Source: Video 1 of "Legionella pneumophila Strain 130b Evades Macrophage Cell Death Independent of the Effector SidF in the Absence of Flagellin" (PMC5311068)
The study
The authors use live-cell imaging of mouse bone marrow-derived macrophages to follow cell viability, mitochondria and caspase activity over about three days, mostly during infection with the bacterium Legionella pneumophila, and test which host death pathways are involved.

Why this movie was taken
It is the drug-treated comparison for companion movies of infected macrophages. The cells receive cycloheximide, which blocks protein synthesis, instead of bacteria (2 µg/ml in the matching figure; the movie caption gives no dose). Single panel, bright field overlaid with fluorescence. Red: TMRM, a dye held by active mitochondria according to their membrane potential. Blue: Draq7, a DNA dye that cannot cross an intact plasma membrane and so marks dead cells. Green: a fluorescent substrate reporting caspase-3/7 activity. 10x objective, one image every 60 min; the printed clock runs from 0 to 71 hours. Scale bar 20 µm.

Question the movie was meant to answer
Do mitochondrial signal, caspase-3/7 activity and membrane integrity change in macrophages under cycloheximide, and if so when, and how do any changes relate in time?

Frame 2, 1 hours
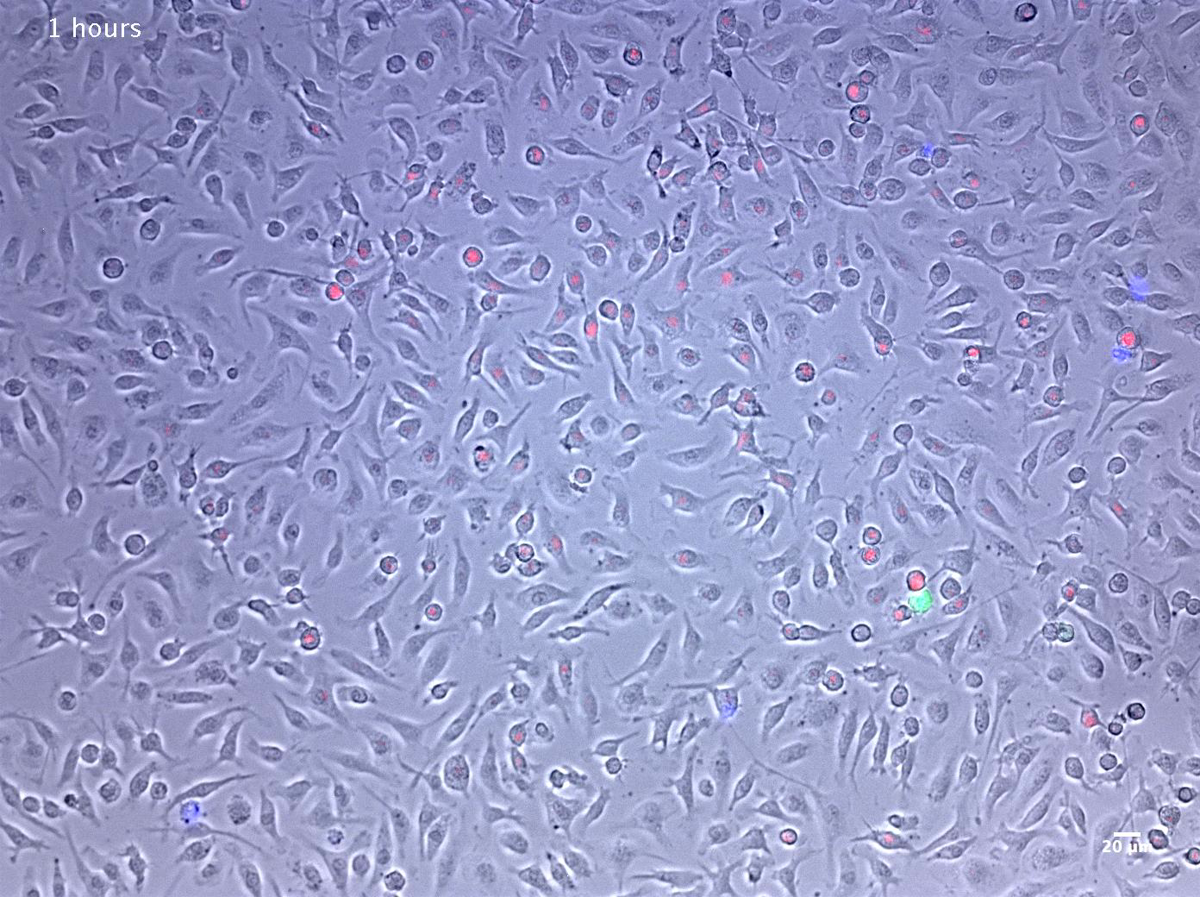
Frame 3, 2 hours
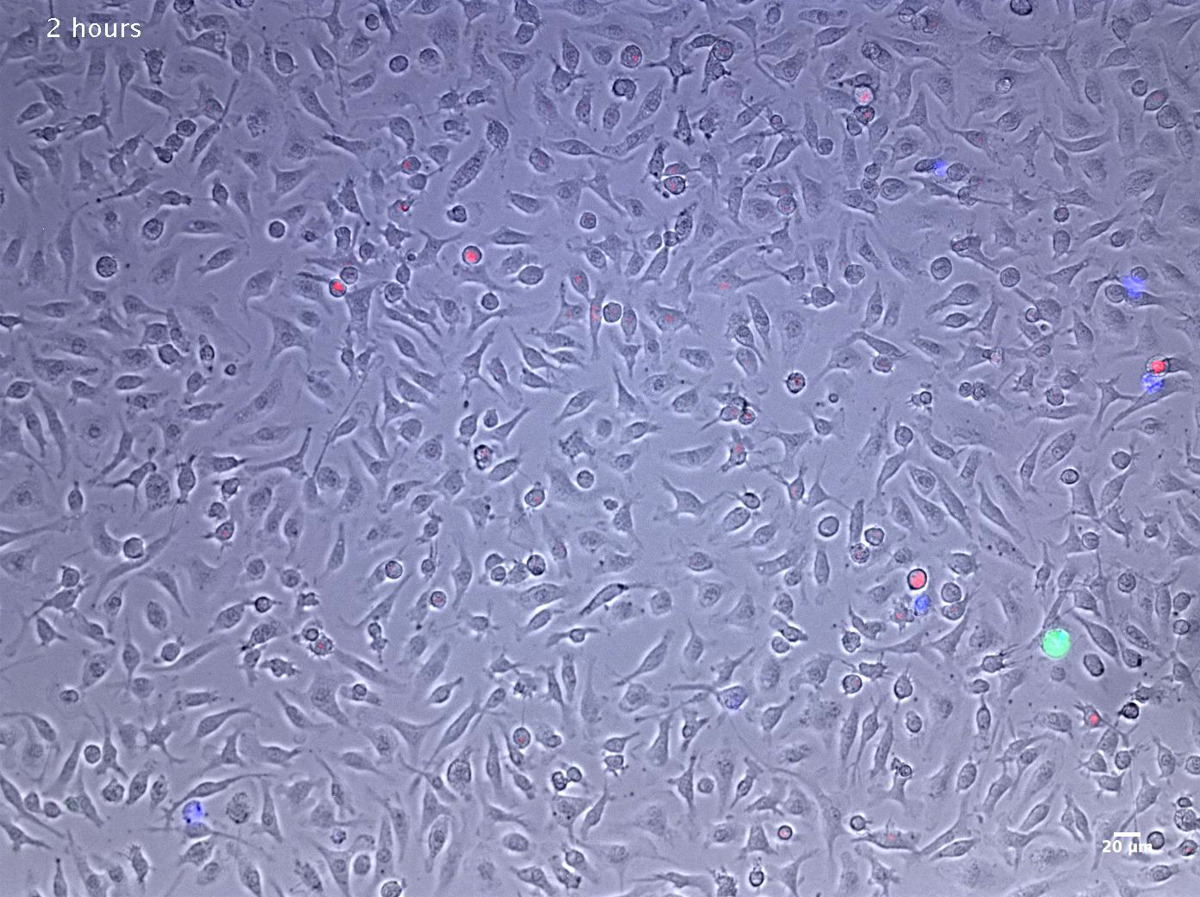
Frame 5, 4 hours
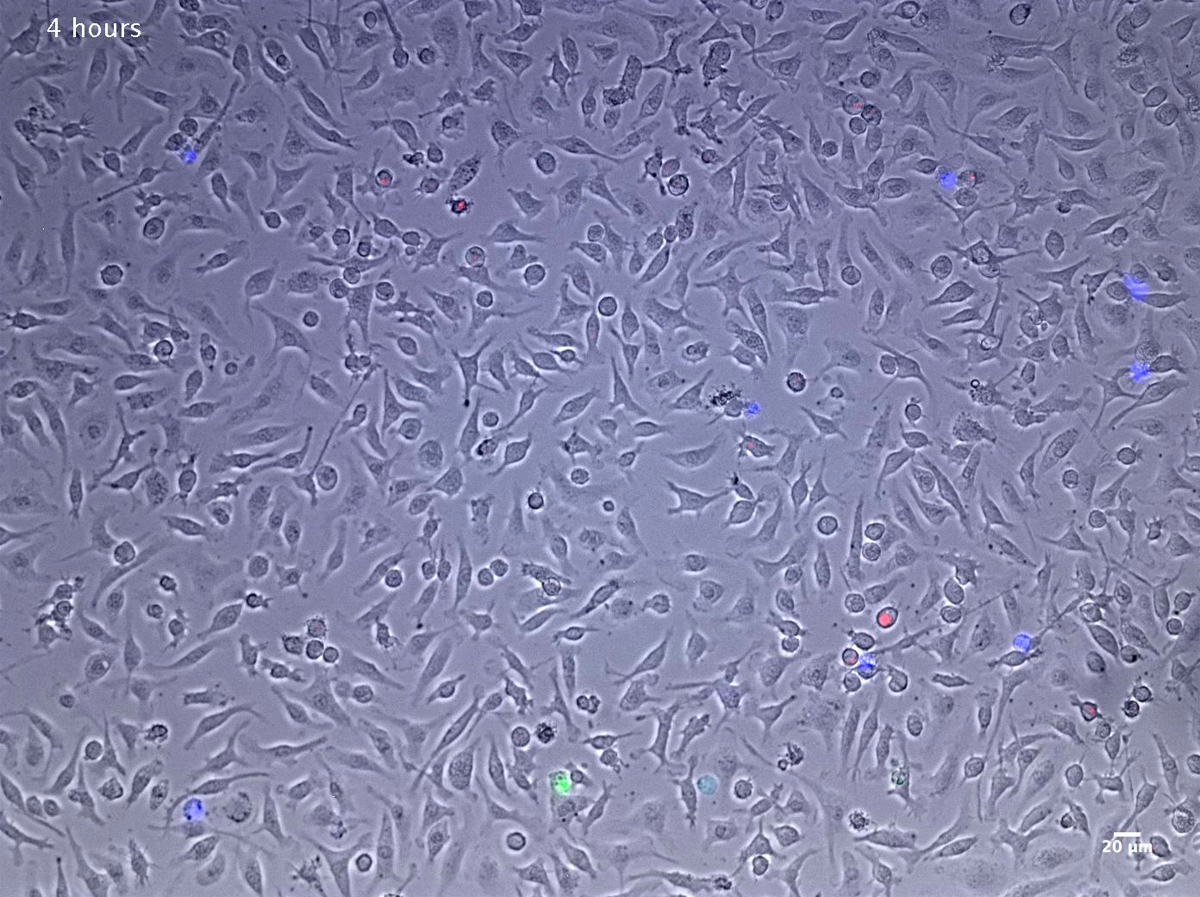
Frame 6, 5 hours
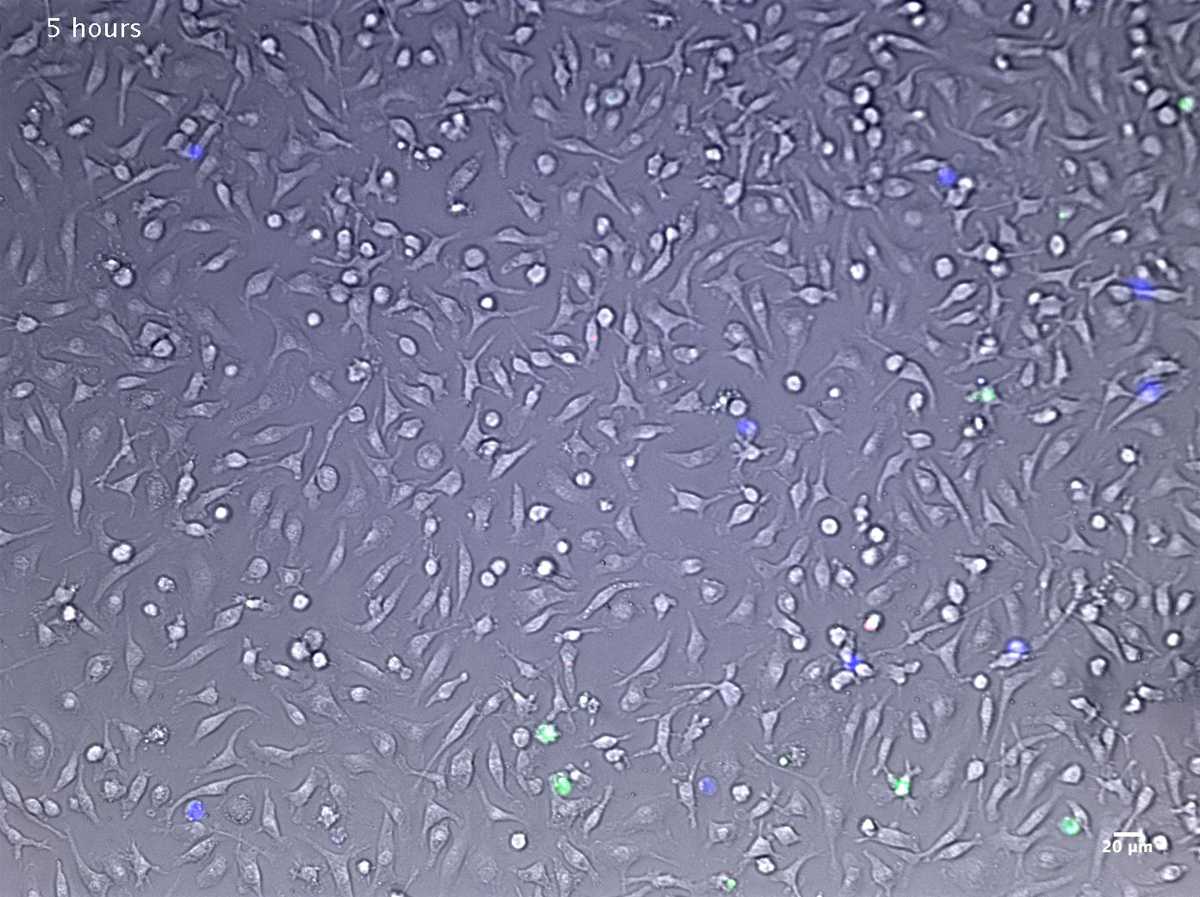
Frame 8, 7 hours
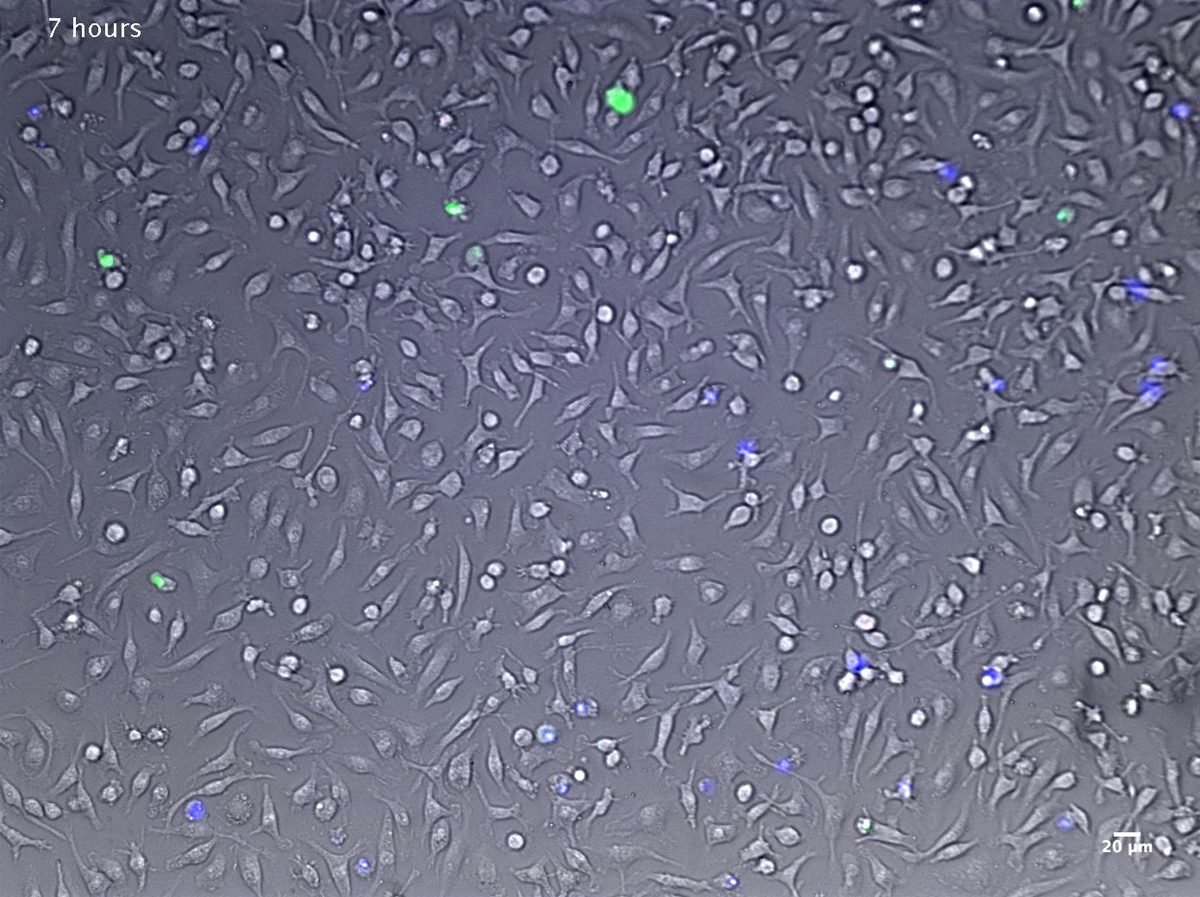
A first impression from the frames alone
The delay from caspase activation to membrane failure ranges from one hour to over a day, and usually lengthens in cells that activate later. Seen: early cells go from caspase-positive to Draq7-positive in about one to two hours, many mid-movie cells take four to five, and individual late cells hold for twelve, twenty or more than twenty-four hours before changing within an hour or two. Known: secondary lysis of apoptotic macrophages is thought to need executioners such as gasdermin E or NINJ1. Inference: prolonged translation block may deplete a short-lived lytic factor, or slow-dying cells may have weaker caspase activity or different ATP reserves. Membrane rupture would then be a separately limited step that the drug itself slows. Longer follow-up and survivor selection could also contribute.

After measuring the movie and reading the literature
Early-dying macrophages burst sooner than later ones
In one movie of macrophages whose protein production is blocked, 26 of 37 cells that switched on death enzymes in the first 12 hours lost membrane integrity within about three hours, against 54 of 268 cells that did so after 24 hours; most of the lengthening happens in the first day, only about two cells lasted a full day, and the cause is untested.

The test the drug explanation needs cannot be run here: there is no uninfected movie, no second apoptosis trigger, no delayed drug, and no protein measurement. What follows is one field in one movie, with two infected movies for comparison.

Under cycloheximide, macrophages pass through a phase in which executioner caspases are active but the membrane still excludes Draq7. In strips a condensed nucleus turns green, the signal often floods the cell, then green vanishes as Draq7 enters, usually within one or two frames. Tracking gave 530 confirmed transitions. Dwell was 3 h or less in 26 of 37 cells with onset before 12 h and 54 of 268 after 24 h. Medians were 2, 5 and 6 h across the first day and 6.5-7 h afterwards. Most of the lengthening therefore falls in the first day. After 24 h a fixed threshold shows no slope (rho 0.03), but two of three peak-relative thresholds leave a small significant one (rho 0.14-0.15). Onset explains only about 5% of the variance, and peak brightness is the stronger correlate. 'Over a day' is two cells: the named one, and a binucleate cell whose nuclei convert together. Two further day-long tracks are identity swaps.

Clipping by the bright early background does not make the trend. Tracking loss is somewhat greater early (11 of 48 against 36 of 252), and early cells may round up about an hour longer before turning green by eye, which could account for a small part. A texture score suggests the reverse but is crowding-sensitive.

Both drug-free infected movies show a weaker drift at two of three thresholds, on 5-8 early cells each, so lengthening is probably not wholly drug-specific. Against that, dwell after 12 h is longer under cycloheximide than in either infected movie. Infection brings its own lytic death, so this cannot be assigned to the drug.

The source paper says caspase activation near 20 h coincides with death and plots population curves; it gives no single-cell lag. Its Fig 6C curves with and without Q-VD rise together for about 8 h, suggesting a background class of early deaths, although the early cells tracked here are caspase-positive, which counts against that reading. I favour, as inference at about 45%, a changing mix of fragile early cells and slower drug-induced apoptosis. Depletion of a lytic factor is untested and not excluded.

Variable, factor-controlled lysis after apoptosis is known; the nearest paper opened shows gasdermin E shortening this phase in L929 cells. Only the modest dependence on activation time was not found in a limited search.

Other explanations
1. Drug depletes a lytic factor such as NINJ1 or gasdermin E (about 15%, untested). For: dwell exceeds infected wells at matched onset, 12-24 h mean 4.1 vs 2.3 and 2.2 h, 24-36 h 5.3 vs 3.1 and 2.4 h (p from 3e-9 to 1e-23); the small residual slope after 24 h; these proteins can limit lysis elsewhere. Against: most lengthening ends by 24 h; a weaker drift without drug; infection adds lytic death, confounding the comparison. Before 12 h dwell does not differ from infected wells (p=0.28, 0.09), but n is 5-8. A labile factor falling to a floor would also give a near-plateau. 
2. Slower execution or different ATP in late cells (about 12%). Dwell correlates with peak green, rho about 0.47, opposite to simple 'weaker caspase', but long dwell itself accumulates product. ATP is unmeasured. 
3. Culture age, density, dye loading or light dose shared by all wells (about 13%). Mineral oil limits evaporation. Untested. 
4. Detection and tracking bias (about 15%). Against: transplanting 216 late traces onto early bright field left median dwell at 8 h and short fraction at 15%. For: 11 of 48 early tracks unconfirmed vs 36 of 252 at 24-36 h; identity swaps. Delayed reporter onset early: strips show rounding or blebbing before green in both groups, by eye about an hour longer in early cells, which would explain a small part. A texture score points the other way (lead medians 2 h early, 9 h late) but is contaminated by crowding.

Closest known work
Nearest opened: PMC8720079: gasdermin E shortens the sublytic phase before dye entry in anti-Fas-treated L929 cells. Same interval; differs in cell, trigger, and population flow cytometry; no onset-time dependence in passages read. 
PMC9754625 (opened): NINJ1 needed for post-apoptosis lysis in venetoclax-treated macrophages; LDH endpoint, no lag distribution; no cycloheximide passage returned. 
PMC6797504 (opened): gasdermin E in cisplatin/doxorubicin secondary necrosis of macrophages; PI endpoint. 
PMC6288192 (opened): gasdermin E not needed in Jurkat and THP-1, against a universal role. 
PMC12697764 (opened, one passage returned): diphtheria toxin, a translation inhibitor, and gasdermin E-independent secondary necrosis; closest trigger, not read in full. 
PMC7556867 (opened; abstract): single-cell ATP loss typically complete within 2 h of caspase-3 activation; not lag to lysis. 
PMC5216131 (abstract only). 
Left as new: only the modest dependence of the lag on activation time, not found in a limited search.

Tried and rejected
Draq7 onset alone as endpoint: neighbours' blue contaminates it. Fixed-threshold dwell in infected movies: inflated by green haze and residual green on dead cells, replaced by peak-relative dwell. Bright-field clipping as cause: rejected by transplant test. Late reporter onset as the whole cause: not supported, but a contribution of about an hour is possible. Day-long tracks at face value: 2 of 5 are swaps and 2 are one cell. Two searches returned nothing relevant.

